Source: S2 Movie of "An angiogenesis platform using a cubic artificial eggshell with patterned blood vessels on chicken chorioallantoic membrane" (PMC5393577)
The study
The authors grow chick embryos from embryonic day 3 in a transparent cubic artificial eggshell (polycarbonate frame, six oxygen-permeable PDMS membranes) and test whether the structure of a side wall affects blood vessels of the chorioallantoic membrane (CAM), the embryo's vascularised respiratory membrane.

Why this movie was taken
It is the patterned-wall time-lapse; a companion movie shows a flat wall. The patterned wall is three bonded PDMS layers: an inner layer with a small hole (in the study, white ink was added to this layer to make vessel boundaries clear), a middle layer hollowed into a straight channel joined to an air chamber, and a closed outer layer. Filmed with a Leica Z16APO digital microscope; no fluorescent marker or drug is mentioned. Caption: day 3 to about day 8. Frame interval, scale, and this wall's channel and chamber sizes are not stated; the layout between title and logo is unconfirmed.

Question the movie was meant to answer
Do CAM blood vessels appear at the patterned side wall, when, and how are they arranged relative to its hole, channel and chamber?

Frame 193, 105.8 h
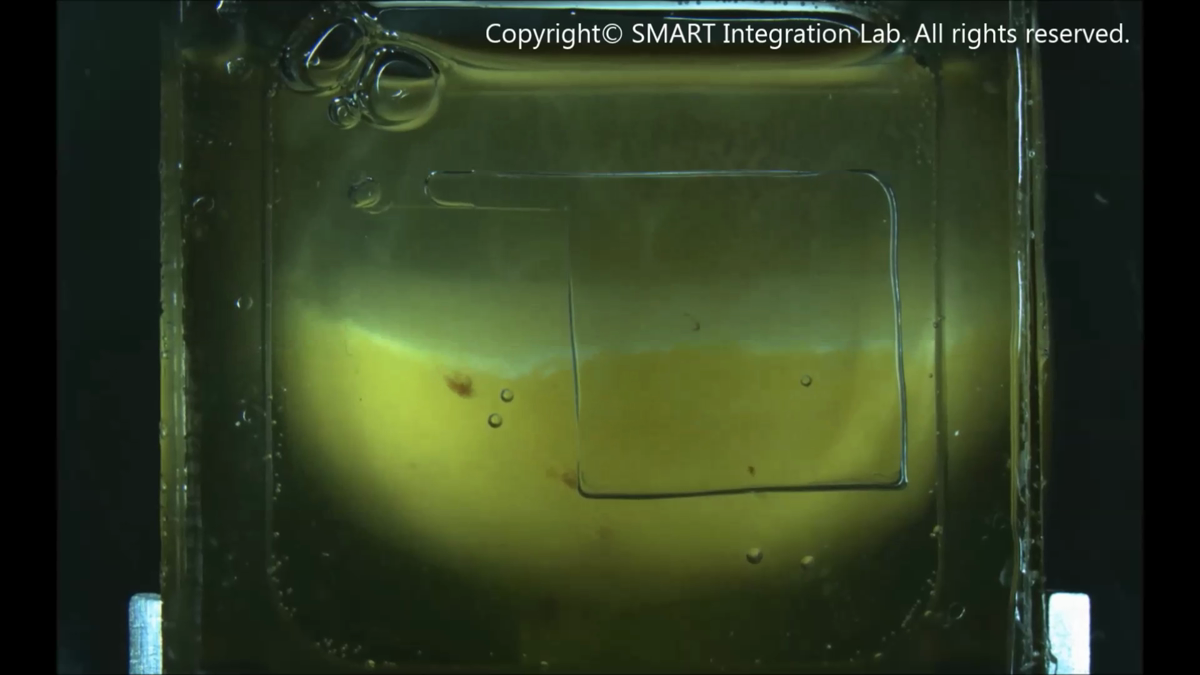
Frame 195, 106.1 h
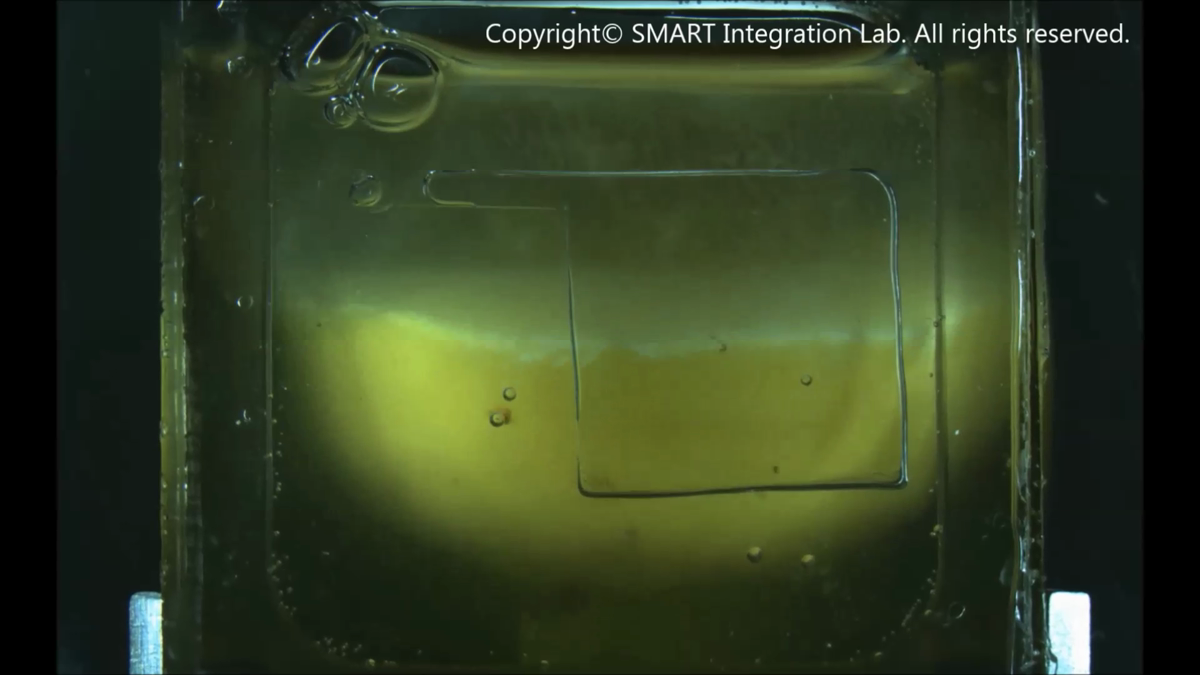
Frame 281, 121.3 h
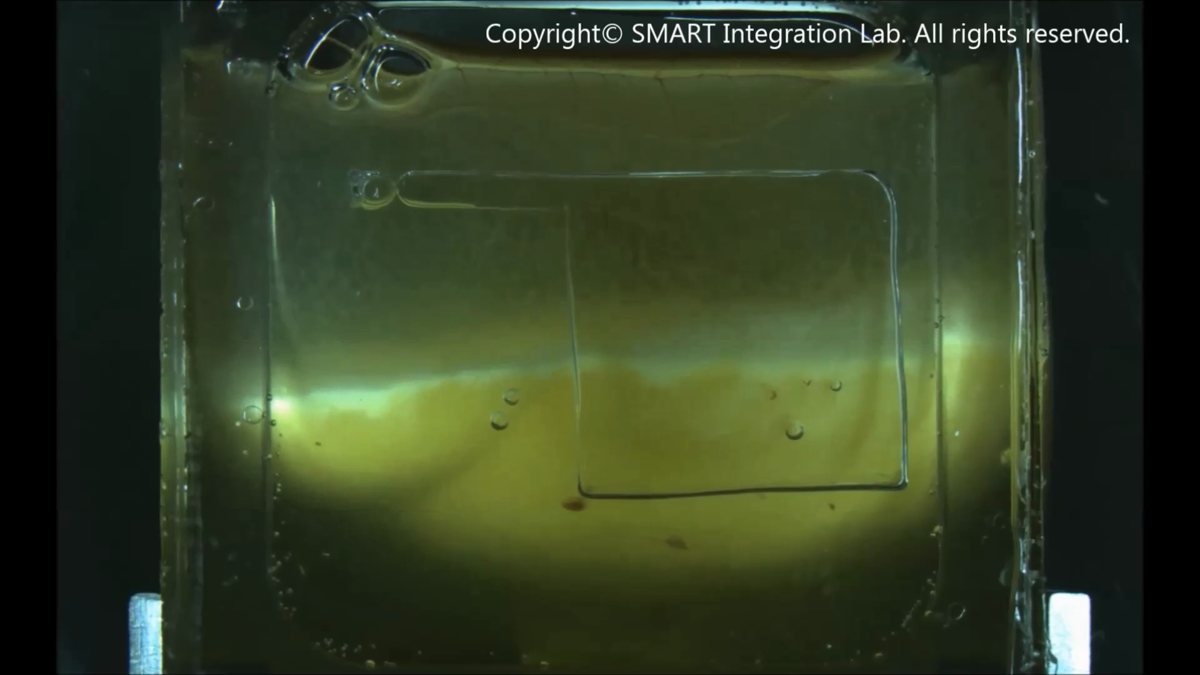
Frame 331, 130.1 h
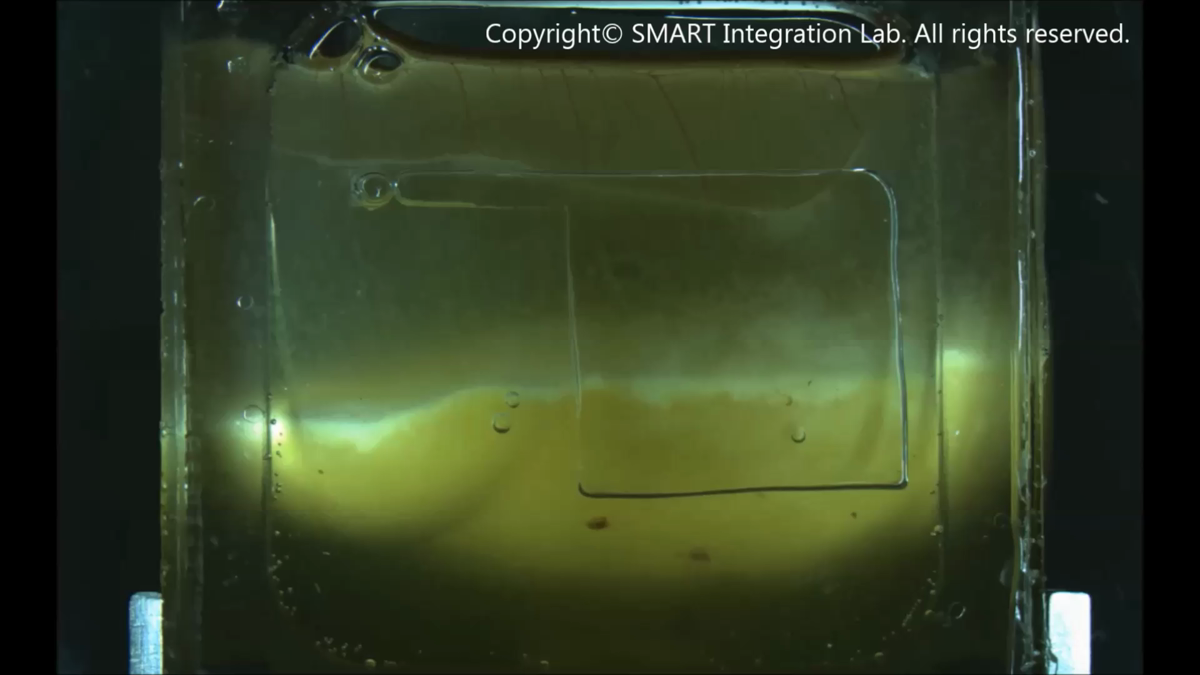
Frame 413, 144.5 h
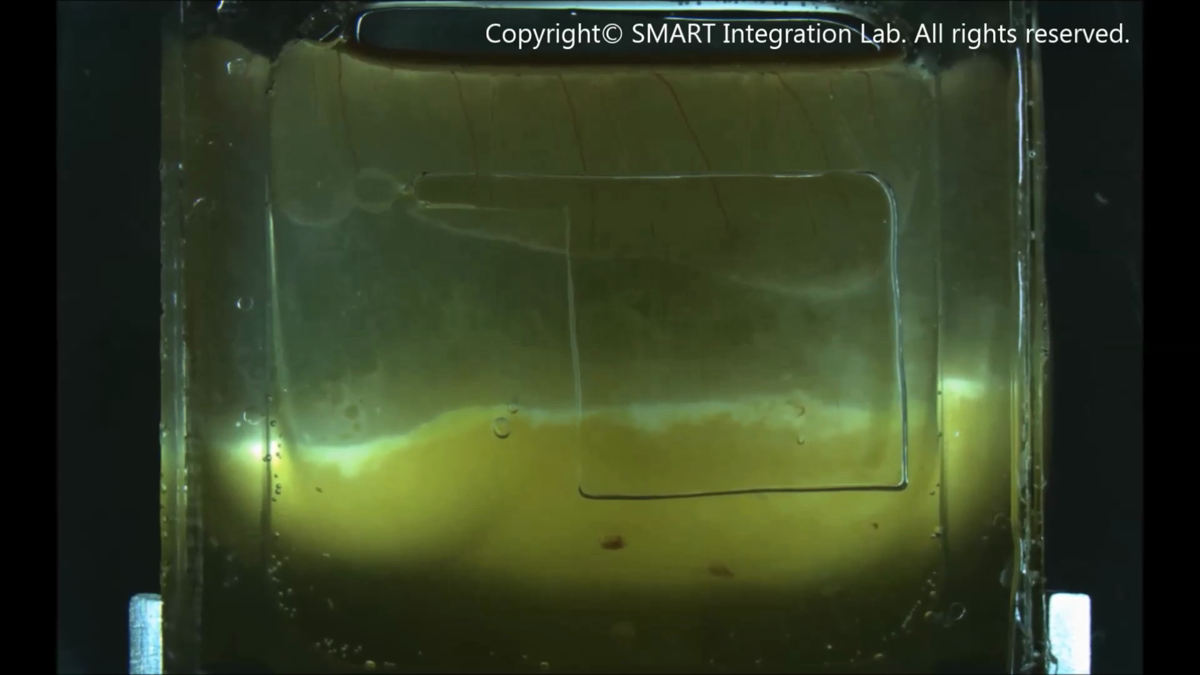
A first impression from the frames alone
Several gas pockets grow, then shrink, and the channel air turns back before the membrane tongue enters. Seen: the channel's air front moves toward the hole until roughly 120-130 h, then drifts back toward the chamber from about 133-140 h. The tongue enters only at about 148 h. The rim bubbles enlarge early, shrink from about 116-130 h and are gone by about 140-144 h. The small wall bubbles also enlarge; one is lost by about 150 h and the other fades late. The pockets are separate but follow the same direction, though not in step, so the contents may switch from releasing gas to absorbing it. Known: embryo oxygen demand rises steeply over these days, and warmed liquid releases gas first. Inference: rising tissue oxygen use, or simple bubble dissolution, could draw down trapped gas and help pull membrane into the channel. The embryo's own respiration would then help drive the patterning. The notes read the early advance as evaporation and did not link the pockets.

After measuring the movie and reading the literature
Trapped air shrinks as breathing membrane spreads
In a clear artificial eggshell, air in a wall channel advances in three bursts, then recedes with tissue following once the embryo's breathing membrane covers its opening; the cause is untested here, and the paper already proposes that embryo oxygen use lowers the chamber pressure.

No gas, oxygen or pressure measurement and no embryo-free control exists for this movie, so the proposed cause, embryo respiration, is untested here. What can be checked is sequence.

The first reader saw trapped gas expand, then shrink before membrane entered the channel. The gas changes are real, but the timing and the independence of the pockets need correcting. Before about 118 h the channel's air front does not advance steadily: it creeps, accelerates towards the hole, and recoils three times, at about 102, 108 and 118 h. All three recoils fall in the same two-frame interval as an abrupt rim change, and in two of the three new rim gas is plainly visible. Venting of chamber gas through the hole is the simplest inference. A jolt is not excluded, and the first new bubble looks too large for the recoil. The rim bubbles are thus not safe independent witnesses.

A bubble in the hole grows and meets the channel air at 118 h; the front then stays still until about 140 h. The descending edge of the chorioallantoic membrane reaches the top of the hole at about f351, and the hole bubble starts shrinking two to four hours later. Tissue lies directly behind it from about 140 h, earlier than the 148 h stated. The big rim bubble turns at about 113 h, as the edge appears beside it, though which comes first is unresolved. In the flat-wall movie one rim bubble also shrinks as the edge arrives. That makes three of three large pockets, in two embryos.

The count against it is as large: at least four small wall bubbles shrank with none seen in contact with that edge, which arrived near the chamber-side ones about 100 frames after the last had gone. Contact is not necessary, and ordinary dissolution may explain much. Tissue pressing on gas would also look similar.

The paper already makes the central argument: it measures chamber pressure below atmospheric, shows that suction enhances and venting reduces induction (Fig 4), and proposes oxygen consumption as the reason. Its pressure trace falls from about day 4.5, before the hole is covered here, which does not favour a purely local switch. Gas loss to metabolically unsaturated tissue is an established idea. What is left is modest: unreported recoils with rim changes in one embryo, and membrane-timed shrinkage of three pockets in two. An embryo-free cube filmed with pressure logged would decide.

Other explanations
(a) Ordinary dissolution and degassing, no biology. For: at least 4 wall bubbles vanish without membrane contact; warmed liquid releases gas first. Against: onset differs by tens of hours, and 3 of 3 large pockets turn near membrane arrival. About 35% as main cause for large pockets, about 65% for wall bubbles.
(b) Growth and fluid pressure push the gas out. For: tissue is directly behind the shrinking hole bubble and domes into the hole. Against: the paper's vented chamber induces less tissue and suction more (Fig 4a). About 35% as a contributor.
(c) Shared temperature or pressure change of the whole cube. For: recoils coincide with rim changes. Against: shrinkage is not synchronous (rim 113 h, chamber-side wall bubble 118 h or earlier, hole 137 h, left wall bubble about 159 h). About 10% for the slow trend; more plausible for the sudden recoils (about 30%).
(d) Evaporation or drainage of the liquid plug. Fits the slow creep, not the three recoils. About 25% for the early phase.
(e) Image artefact. The f195 view jump is one, but shifts are under 2 px and the changes are local. Under 5%.

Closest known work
Nearest, opened: PMC5393577 (source): same device, same idea (oxygen use lowers chamber pressure and draws membrane in), with pressure data. Left as new: only the visible gas behaviour, i.e. three recoils with simultaneous rim changes, the hole bubble, and shrinkage of three large pockets near membrane arrival.
PMC6638188 (opened at 'oxygen window' passages): theory that metabolism leaves tissue gas unsaturated and governs small gas pockets; same principle, in divers.
PMC4359160 (Egg-in-Cube, same group, keyword passages only): same cube without a chamber; no bubble passage returned.
Listing only, not opened: PMC4482426 (extended oxygen window), PMC13683752 (water scorpion gas gill), PMC11427668 (water vapour expands gas in PDMS chips, at PCR temperatures).

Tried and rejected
Hough fitting of diameters was unstable. Automated meniscus tracking crashed; grids and kymographs were read by eye. Dark-pixel area for the left wall bubble was confounded by debris and the yolk line. 'Contact is required for shrinkage' rejected: at least 4 wall bubbles shrank without it. 'Pockets are separate' is unsafe: 3 of 3 recoils coincide with rim changes. 'Retreat from 133 h' rejected. Volume balance for venting not possible (depth unknown). Literature searches found no report of bubble shrinkage on this membrane; six word-matching searches do not prove absence.

